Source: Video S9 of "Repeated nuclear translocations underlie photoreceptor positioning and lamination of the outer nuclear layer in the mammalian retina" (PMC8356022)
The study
The authors film photoreceptors in living, explanted retinae of young mice, track the position of their nuclei along the apico-basal (depth) axis, and test which parts of the cytoskeleton matter by adding drugs or by knockdown.

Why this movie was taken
It is one of the drug tests. The retina is from a postnatal day 3 Nrl.GFP+/+ mouse, in which post-mitotic rods express GFP (shown in grayscale). It was treated with 25 µM ciliobrevin D, a dynein inhibitor. The GFP fills the cell; the nucleus takes up most of the cell body, so cell body position is taken as nuclear position. Coloured dots and lines mark individual tracked nuclei and their paths. Two-photon time-lapse, single panel, one stack every 10 min; the printed clock (hh:mm) runs from 00:00 to 05:00. Scale bar 10 µm. In these experiments drug was added after a 2 h control period; whether the clip includes that period is not stated, nor is which end is apical.

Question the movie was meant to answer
How do rod nuclei behave along the depth of the retina over time in the presence of this drug?

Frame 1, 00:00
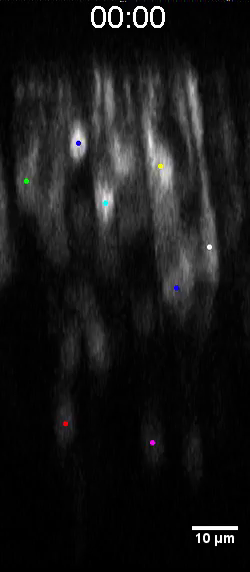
Newborn rods are positioning their nuclei along the depth of a P3 retina, where the photoreceptor layer is still forming. Rods are born from progenitors that divide at the apical surface. The young rod is a slender cell whose nucleus can travel through its processes, and other work shows these nuclei moving both ways before they settle in the outer nuclear layer. In photoreceptors the centrosome sits apically, so microtubule minus ends should point that way. Dynein, a minus-end motor, would then pull the nucleus apically, while kinesins, actomyosin or crowding by neighbours could move it basally. Ciliobrevin D tests this: if dynein is needed, apical runs should fail, leaving nuclei stalled or drifting basally.

At the start, Nrl-driven GFP shows rod somata at many depths, with the eight tracked nuclei spanning roughly 65 µm. Most somata are crowded in one zone, and their thin processes reach toward a common boundary, probably the apical surface. A few rods lie much deeper, probably not yet in their final layer; their weaker GFP may partly reflect light loss with depth. The spindle-shaped somata fit nuclei held in narrow processes, although axial blur also elongates them. A single time point cannot show movement or a drug effect.

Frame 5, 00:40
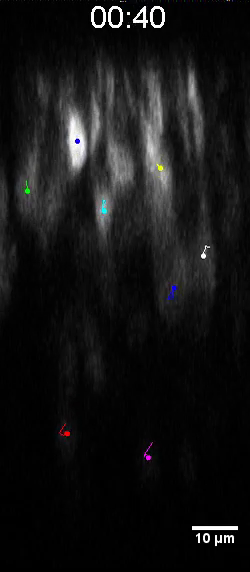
The rod nuclei mostly stay near their starting depth, with small shifts and no long, directed run in 40 minutes. Four move about 2 µm away from the presumed apical surface and the deepest tracked one about 3 µm, while the two uppermost tracked somata barely change depth. Both deep nuclei shift mainly in the first 10 minutes. An untracked deep soma between them and the crowd moves about 4 µm the same way in that step, deep GFP falls by nearly half, and the apical processes shift about 1 µm in the opposite direction. The deep move is therefore probably shared settling or swelling of the explant, or an optical change, rather than transport of individual nuclei.

The deeper nucleus in the main crowd steps about 2 µm basally, then returns between 00:30 and 00:40. If real, this suggests short apical moves remain possible, but its soma is blurred and overlaps neighbours. The slight basal bias fits weakened dynein pull, yet drug exposure at this time is uncertain. The most apical tracked rod brightens strongly without moving; rising Nrl-GFP or a focal shift could explain this.

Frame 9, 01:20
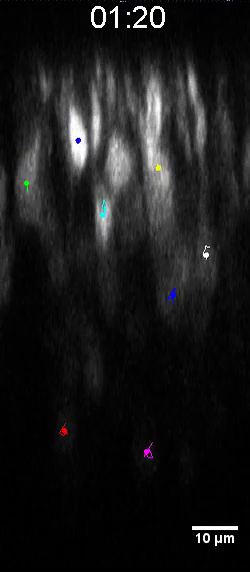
The rod nuclei still hover near their starting depths, making small back-and-forth steps rather than directed runs. One nucleus at the edge of the main crowd moves about 2 µm apically in the first 10 minutes and then holds. One of the two deepest recovers about 1.5 µm apically by 01:00. The deeper nucleus in the crowd instead drifts about 3 µm basally until 01:10, then regains roughly half. The brightest, most apical rod stays put.

These reversals weaken the slight basal bias I noted earlier, which now looks more like fluctuation. Their different timing argues against a shared tissue slide. Jostling by neighbours, or short motor or actomyosin pulls that cancel out, could produce them, but in dim, blurred somata tracking error may account for much of the movement. Short apical steps do not show that dynein is still working, since other forces could cause them and drug exposure here remains uncertain. What is absent so far is sustained travel in either direction.

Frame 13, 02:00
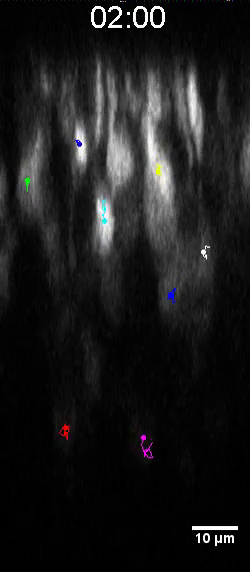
The rod nuclei still make no sustained journey. Most finish within about 1 µm of their depth at 01:20, and the brightest soma of the crowd's middle lies just over 1 µm more basal. Nearly all dip slightly basally at 01:40 and several then recover, and the apical processes dip and recover too, so part of this motion is probably shared tissue or focal movement. That qualifies my earlier argument against a common slide.

The two deepest nuclei are marked as jumping apically together between 01:40 and 01:50, by about 3 and 2 µm. The deepest goes on by another 1.5 µm to reach slightly past its earlier range, while the other stops and ends near its 01:20 depth. Their dim GFP profiles follow by only about 1 µm, so much of the jump may be tracking error or shared motion. If the rest is real, residual dynein pull, another force or pressure from neighbours could drive it, and drug exposure remains uncertain.

The most apical tracked rod dims and narrows within 20 minutes, recovers briefly at 01:50, then dims again. With its earlier brightening, this flicker favours movement through the imaging plane over changing Nrl-GFP expression.

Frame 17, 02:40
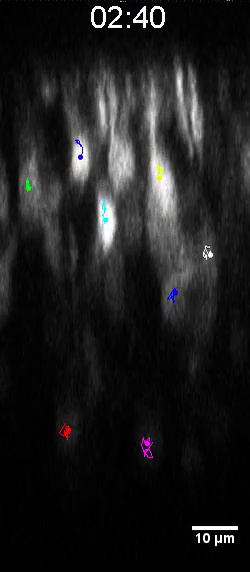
The most apical tracked rod nucleus, which had held its depth until now, begins a slow, directed basal drift: it moves further basally in every 10-minute step, about 3 µm in total. The nearby rod just below it barely changes depth, so a common tissue slide cannot explain this. Its soma also brightens and widens at 02:20, so part of the shift could come from the cell moving into the plane, but both ends of the soma end up more basal, supporting real displacement.

A basal drift is what lost dynein pull would allow, with kinesin, actomyosin or neighbour pressure winning. If the clip includes the 2 h control period, the drug has only just arrived, but that is unknown, and one nucleus cannot establish a drug effect.

The other nuclei still fluctuate. One upper rod slips about 1.5 µm basally, mostly in the last step, and the deepest loses about 1 µm of its apical gain, so that move did not become a sustained run.

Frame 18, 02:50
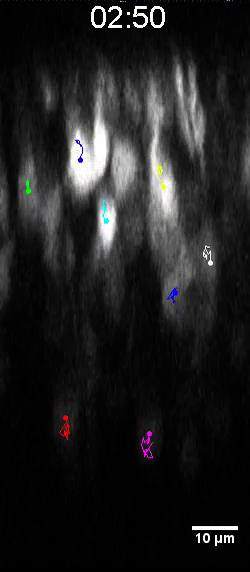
The upper and deep rod nuclei shift in opposite directions in this step. The upper rod that had just begun to slip moves about 2.5 µm further basally, and a rod at the edge of the crowd about 2 µm, while the two deepest step about 3 and 2 µm apically, slightly past their earlier ranges. Two crowd somata barely move. A rigid slide of the retina cannot produce this, though local tissue strain could, and the deep pair moving together in dim somata may be shared local motion or tracking error. If real, apical force persists there, through residual dynein or another source.

The most apical tracked rod's basal drift slows to roughly 0.5 µm. A very bright soma appears beside it within ten minutes and merges with its outline, making that step uncertain. This is too fast for new Nrl-GFP expression; the neighbour probably shifted into the plane, or slid basally along the thin process seen there earlier.

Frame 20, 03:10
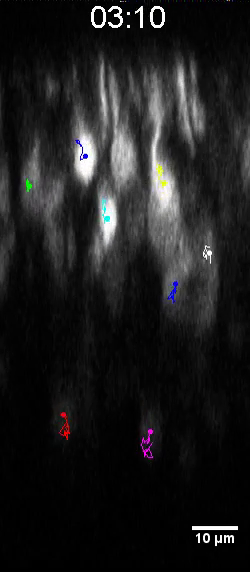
The rod nuclei show a shared, slight apical bias rather than independent runs: all eight tracked nuclei end more apical than at 02:50, mostly by 0.5 to 1.5 µm. Untracked processes near the apical side also shift that way, so tissue or focal movement probably explains much of it. Two nuclei at the basal edge of the crowd exceed this, each gaining about 2 µm. One merely recovers its previous basal step, while the other moves mainly after 03:00. Residual dynein pull, another force or local crowding could account for that extra motion.

The most apical tracked rod stops drifting basally and regains under 1 µm, so its earlier drift did not become sustained travel. The bright soma beside it is gone by 03:00, leaving a thin process. That brief appearance favours passage through the imaging plane over the basal slide I suggested, and makes 02:50 a poor baseline. The deep pair keep their apical positions but add little.

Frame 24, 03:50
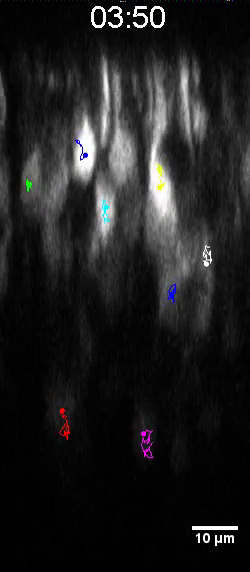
The rod nuclei still fluctuate locally without any sustained travel. The two nuclei at the basal edge of the crowd give back the roughly 2 µm apical gains I noted at 03:10: one drops mostly by 03:20 and the other slides back over the next 20 minutes. Those gains were therefore excursions, not the start of migration.

Meanwhile, a soma in the middle of the crowd moves about 2 µm apically in small, successive steps. The most apical tracked rod and its untracked neighbour barely shift, so a uniform tissue slide is unlikely. Its soma dims as it moves, however, and from 03:20 a fainter GFP-filled profile trails from its basal side, either another rod entering the plane or this rod's own basal process. Passage through the imaging plane and overlap could therefore account for part of the step.

One deep nucleus gains another 1 µm and reaches its most apical position so far, while the other hardly changes. Slow apical displacement is thus still possible, through residual dynein, actomyosin or neighbour pressure, but these frames cannot distinguish them. The persistent basal drift expected if basal forces acted unopposed has not appeared.

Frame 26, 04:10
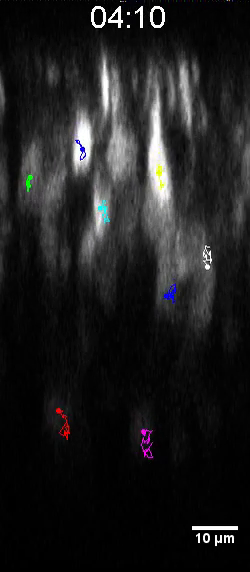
One upper rod nucleus moves apically by about 3 µm, mostly after 04:00, regaining much of the depth it lost around 02:50. The basal end of its bright soma retreats apically by about as much. Its bent, thin apical process is replaced by a straight, GFP-filled taper, as if the cell body were being drawn into it. However, a process swinging into the imaging plane could produce much the same change within ten minutes.

The most apical tracked rod and an untracked neighbour gain about 1 µm, mostly before 04:00. The apical processes shift by nearly as much over the interval, so those small gains are probably shared tissue or focal movement. A crowd soma between the upper rods holds its depth, the nuclei at the crowd's basal edge slip under 1 µm basally and the deep pair barely moves, so a uniform slide does not explain the 3 µm step.

If the clip includes the 2 h control period, drug has now been present for about two hours; otherwise longer. If the soma really moved, apical force persists, through incompletely blocked dynein, actomyosin or neighbour pressure, but it returns this nucleus to its old range rather than driving a new journey.

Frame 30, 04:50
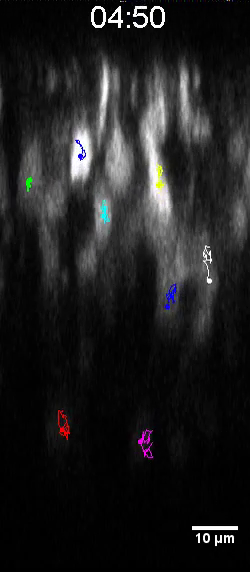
The rod nuclei shift basally almost throughout: seven of the eight end 1.5 to 4 µm deeper and only one, at the side of the crowd, holds its depth. The two largest apical gains prove temporary. The deep rod that had reached its most apical position drops about 4 µm by 04:30 and then holds, while the upper rod gives back about 3 µm, also mostly by 04:30. Its straight taper gives way to a bent, thin process with a separate, wider GFP-filled profile above it, so the apparent drawing-in at 04:10 was probably overlapping cells or a process crossing the imaging plane. The other deep rod loses about 2 µm.

The two nuclei at the crowd's basal edge reach their most basal positions yet. One completes a basal run that began at 03:30, moving deeper in every step for an hour and covering nearly 5 µm before it stops. The other falls about 2.5 µm.

The apical processes move basally by only about 1 µm, whereas untracked crowd somata move about 2 µm, so part of this is shared, but the tissue does not slide as one block. Weak dynein pull would permit such slippage, yet crowding or local tissue strain could too.

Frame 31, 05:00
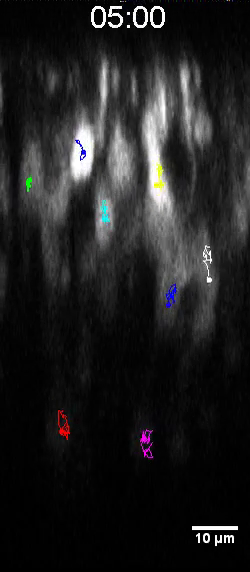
The rod nuclei end the movie close to where they were at 04:50. The two nuclei at the crowd's basal edge stop slipping and stay within about 0.5 µm. The most apical tracked rod regains about 1 µm, but its soma's basal end barely shifts, so this is within the usual fluctuation.

Over five hours every track stays within a range of about 2 to 8 µm. Yet the tracks do not simply retrace: seven of eight nuclei end deeper than they began, four of them by about 3.5 to 7 µm, and the average drift is nearly 3 µm. Part of it belongs to the first 20 minutes' settling, but the presumed apical boundary does not move basally with them. Force still reaches these nuclei in both directions, while no apical run lasts.

Untreated rods filmed in the same study, at ages not stated, can travel about 50 µm apically within an hour. This fits dynein being needed for fast apical runs, with crowding, actomyosin or kinesin shuffling nuclei and letting them sink. Basal motion is slow too, perhaps because it is passive, or because ciliobrevin D also impairs plus-end transport, as it does in axons (PMC4491617). Reduced tissue health or naturally settled nuclei remain possible.

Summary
Newborn rods hold their nuclei in slender cells, where apical and basal forces set nuclear depth. Dynein on microtubules with apical minus ends should pull apically; kinesins, actomyosin or crowding could push basally. With ciliobrevin D, nuclei jittered in reversing steps of about 1-3 µm, and no apical run lasted. In the first 10 minutes the deep rods, tracked and untracked, shifted basally together as their GFP faded, so that step is probably settling or optical. Around 02:50, upper rods slipped basally while the deep pair stepped apically; the slight apical shift of all eight at 03:10 was probably partly tissue or focal movement. An upper rod regained about 3 µm apically at 04:10 and lost it by 04:50, when seven of eight nuclei had moved deeper.

From start to end, seven of eight nuclei finish more basal: four by about 3.5-7 µm, the other three by 2 µm or less, with an average over all eight of nearly 3 µm. The presumed apical boundary does not shift basally, so this is slow net drift within the tissue rather than a slide of the whole retina. About half of the average arises in the first 20 minutes and most of the rest after 04:10.

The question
Rod nuclei fluctuate locally and sink slowly, with no sustained apical journey. The starting depths at 00:00 and the compact tracks at 05:00 show this best. The crowd-edge nucleus that ends about 7 µm deeper makes the clearest directed run, nearly 5 µm basally between 03:30 and 04:30.

The contrast with untreated rods in the study's other films is large: one travels about 50 µm apically within an hour, and another sinks more than 40 µm in five hours. The pattern fits dynein driving the fast apical runs, with slower basal motion left over. Those films show chosen cells of unstated age, and here eight nuclei, several in dim or overlapping somata, and unknown drug timing limit the answer, so this clip alone cannot prove that ciliobrevin D caused the confinement or the basal bias.

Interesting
Basal motion survives but is slow. It may be passive displacement by crowded neighbours, as proposed for the basal drift of progenitor nuclei in zebrafish retina (PMC7538155), or kinesin may be slowed too, since ciliobrevin D impairs transport both ways along axons (PMC4491617). Confidence is low to moderate. Tracking many sparsely labelled rods before and after the drug, with dynein and kinesin knocked down separately, would test this.

Nuclei sometimes move together, as the deep rods do at 00:10 and 02:50 and nearly all do at 03:10 and by 04:50. Neighbours may transmit force, or the tissue may shift. I am fairly confident of shared motion but not its source. Co-imaging static landmarks and Müller glia, then subtracting tissue motion, would separate these.

Apical gains are repeatedly lost, in the crowd-edge pair by 03:50 and in a deep and an upper rod by 04:50. Incompletely blocked dynein may start runs without sustaining them, or a nuclear anchor may be weak. Confidence is low, because overlap, focal drift and tracking error in dim somata could mimic reversals; some marked jumps of the deep pair exceed the shift of their GFP. Faster imaging of a nuclear marker with dynein knockdown, alone and with myosin inhibition, would test it.

